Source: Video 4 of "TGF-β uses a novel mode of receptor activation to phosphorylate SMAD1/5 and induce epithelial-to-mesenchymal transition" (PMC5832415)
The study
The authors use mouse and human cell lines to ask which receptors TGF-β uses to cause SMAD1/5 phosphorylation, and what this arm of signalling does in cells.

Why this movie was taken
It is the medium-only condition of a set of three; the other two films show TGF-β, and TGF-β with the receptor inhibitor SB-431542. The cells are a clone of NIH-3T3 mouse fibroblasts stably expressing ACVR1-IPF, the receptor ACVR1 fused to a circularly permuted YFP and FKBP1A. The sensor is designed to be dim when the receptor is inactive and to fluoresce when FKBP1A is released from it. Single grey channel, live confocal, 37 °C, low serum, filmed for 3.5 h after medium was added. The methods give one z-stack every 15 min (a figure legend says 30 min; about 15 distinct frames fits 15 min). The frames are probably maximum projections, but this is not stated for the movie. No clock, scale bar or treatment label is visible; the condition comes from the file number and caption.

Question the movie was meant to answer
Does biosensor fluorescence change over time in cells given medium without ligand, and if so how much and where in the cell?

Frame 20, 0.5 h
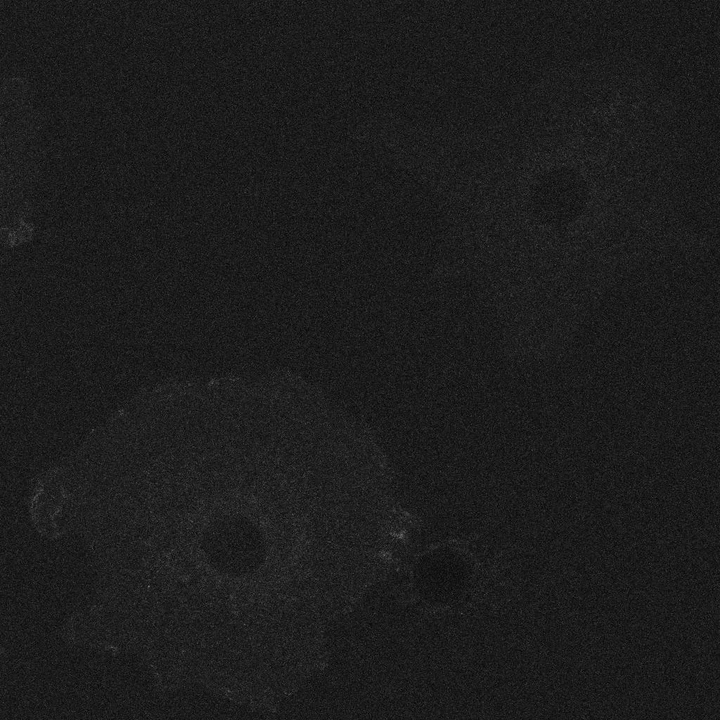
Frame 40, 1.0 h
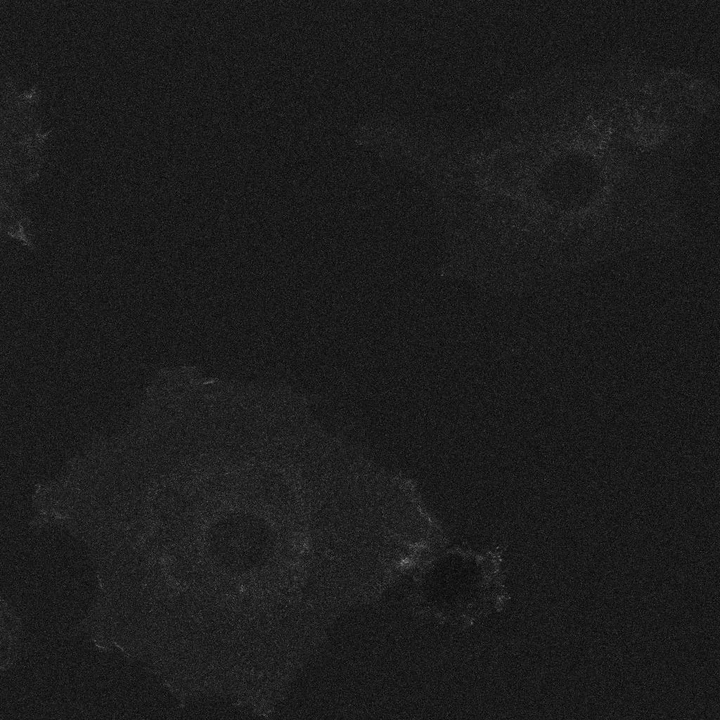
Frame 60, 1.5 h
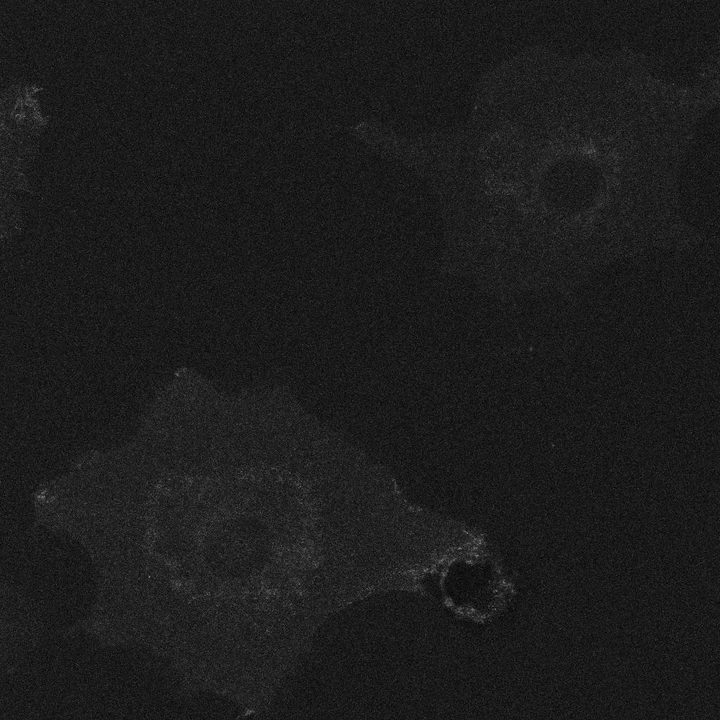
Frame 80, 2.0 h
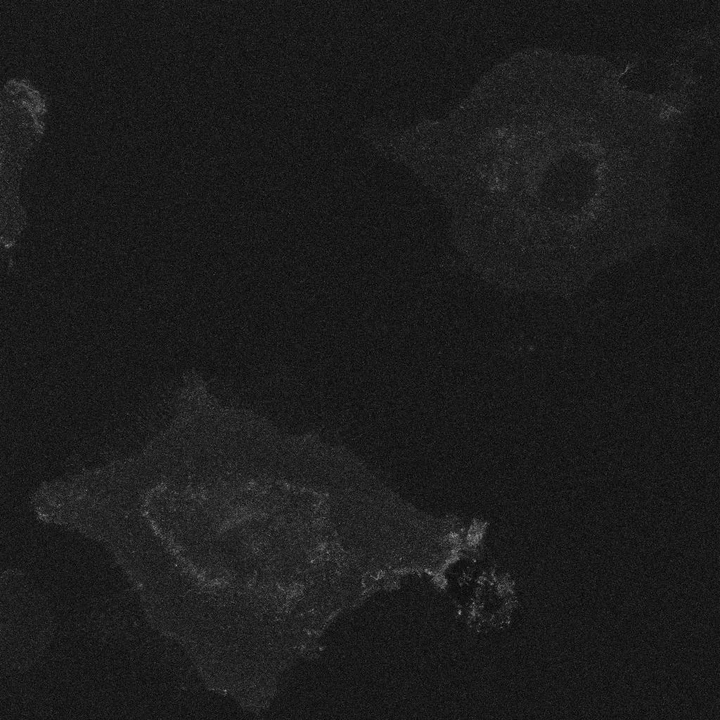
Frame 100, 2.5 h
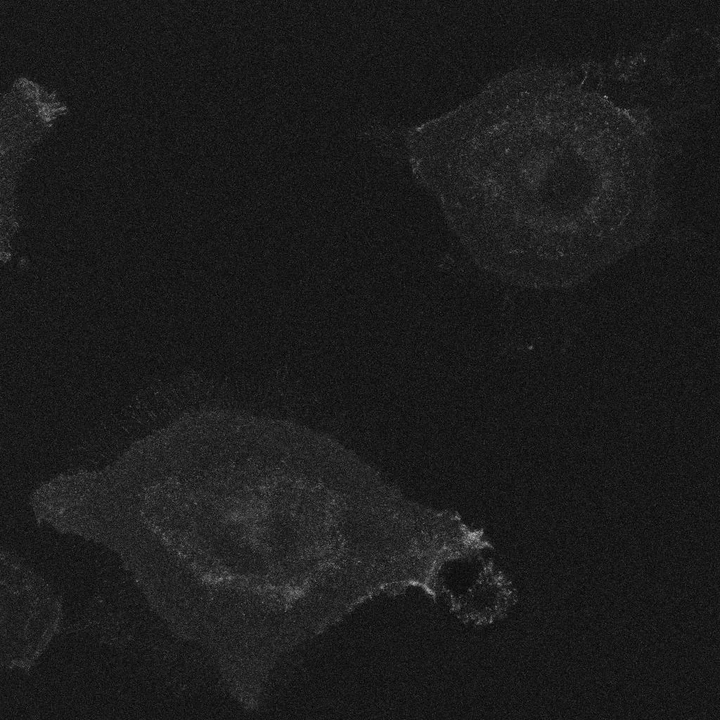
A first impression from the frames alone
The optical plane may sink toward the substrate and mimic part of the sensor rise. Seen: the large cell's sharp dark nucleus fades by about 1.8 h, while substrate-level structures (retraction threads, puncta) become clearer and the neighbour changes from a dark core into a granular footprint-like ring. A cell-free speck also brightens between 1.5 and 2.25 h. Inference: one slow downward drift through a thin section would link all of these. Nuclei as dark as the medium at the start also sit poorly with a full-depth maximum projection, since membrane above and below should fill them in. Against it, the distant nucleus remains visible to the end and the speck is steady after 2.25 h while lamellae still rise.

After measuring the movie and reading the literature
Shallow imaging depth leaves control brightening partly uncertain
In one film of cells given no growth factor, the imaged slab did not reach over the tops of at least two of the three cells examined, so a drift of focus toward the glass may account for part of the early brightening, but this could not be proved and would not explain the continued brightening later.

The question is whether unstimulated fibroblasts carrying an ACVR1 activity sensor truly brighten, or whether the microscope slides down onto better-lit membrane near the glass. The decisive test needs the original stacks and cannot be run. The best substitute failed. Dimming a late frame and adding noise should show whether early edges are blurred; a deficit appears with the 3.5 h template but not consistently with four earlier ones, in 2 of 2 cells. Settling is therefore about an even bet.

The first reader's observations are there. In 2 of 2 nuclei measured, the dark disc fills: the large cell's rises from medium level to 18 counts above, the upper cell's from 2.5 below to 7 above. The neighbour changes from a dark core to a granular ring, although the dark core returns at 2.5 and 3.0 h.

The firmest result is about depth. At 0 h, 2 of 3 cells in the field have cores darker than bare medium. A maximum projection with a medium-only slice above them could not show that. The slab did not extend above those cells.

For settling: the speck, the ring and 15 cell-left puncta rise mostly before 2.25 h and then slow. In the inhibitor film, 2 of 2 cells gain outer relative to perinuclear signal within an hour, with little perinuclear change. But the speck and puncta lie where cells withdrew and could be growing membrane remnants, and the inhibitor-film cells visibly extend.

Against it: the edge test; the returning dark core; an upper-cell reversal at 2.25 h while the speck brightens; a nucleus in the inhibitor film that stays dark throughout; and a bright TGF-beta-film cell whose lamella does not outpace its centre.

Settling would not be the whole story anyway. After 2.25 h the ground structures are nearly level, yet the large cell's summed signal rises another 1.4-fold. This is sensor rise or cell-shape change in one field; the two were not separated.

The paper gives projection and quantification but no slice range, focus control or background handling. Its caption describes a modest rise; its plot is nearly flat. Falling medium makes raw frame means nearly flat here, while medium-subtracted means rise; whether the authors plotted raw means is unknown.

Axial drift and its correction are well known (Fast4DReg). What remains is a caution for these films: partial-depth imaging is shown, drift is possible, and the early lamellar rise should not be read quantitatively.

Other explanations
(a) Sensor rise without net focus shift (about 0.25). For: no robust early edge blur; adding a constant medium-exclusion offset to a 3-4x membrane rise reproduces much of the nuclear filling (inference); large cell continues to rise after 2.25 h. Against: speck and ring level off while the cell rises.
(b) Spreading, contraction and movement (contributes about 0.7; sufficient with a sensor rise about 0.25). For: large cell elongates, neighbour moves and its dark core returns, video 6 lamellae visibly extend. Against: does not by itself brighten a stationary cell-left speck.
(c) Migrasome-like growth of remnants on retraction fibres (about 0.35 for the speck and puncta). For: they lie where cells withdrew; such growth is known (abstracts). Against: cannot explain nuclei. Not excluded by any test here.
(d) Display or laser change: unlikely as main cause; medium falls smoothly while cells rise.
(e) Falling medium alone fills nuclei: medium falls about 4 counts, the nuclei gain about 10 and 18 relative to it, so insufficient.

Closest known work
PMC10022679 (Fast4DReg; opened passages) is the nearest paper opened: live imaging is prone to drift, including from temperature change, and axial drift can be corrected from 3D stacks. Same: the class of problem. Differs: general tool, no ACVR1 sensor. What is left as new: only the warning that these particular projections are partial-depth. Abstracts only: PMC7318612 (z-motion artefacts in reporter imaging), PMC5943362 (focus maintenance), PMC11473597 and PMC9950420 (migrasome growth). Michel et al. 2011 (the sensor) is cited by the paper, not found in searches.

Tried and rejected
Edge-blur test withdrawn after repeating with five templates. Noise skew 0.16-0.34 as a test for projection: not diagnostic. Speck by local maximum before 1.0 h: locked onto the overlying foot. Nuclear filling as sole proof: not sufficient. Sector-only lamella measure for video 6 replaced by all-angle measure; the gain is smaller (A: 2.0 to 3.4, B: 1.6 to 3.2 by 1.0 h). Video 5 top-right speck appears abruptly at 1.5 h: probably debris. Fibre boxes above the large cell: contaminated by the cell body. Video 5 bright cell: lamella 7.4 to 27 and nuclear-adjacent 8.4 to 44 by 2 h, i.e. lamella does not gain more.

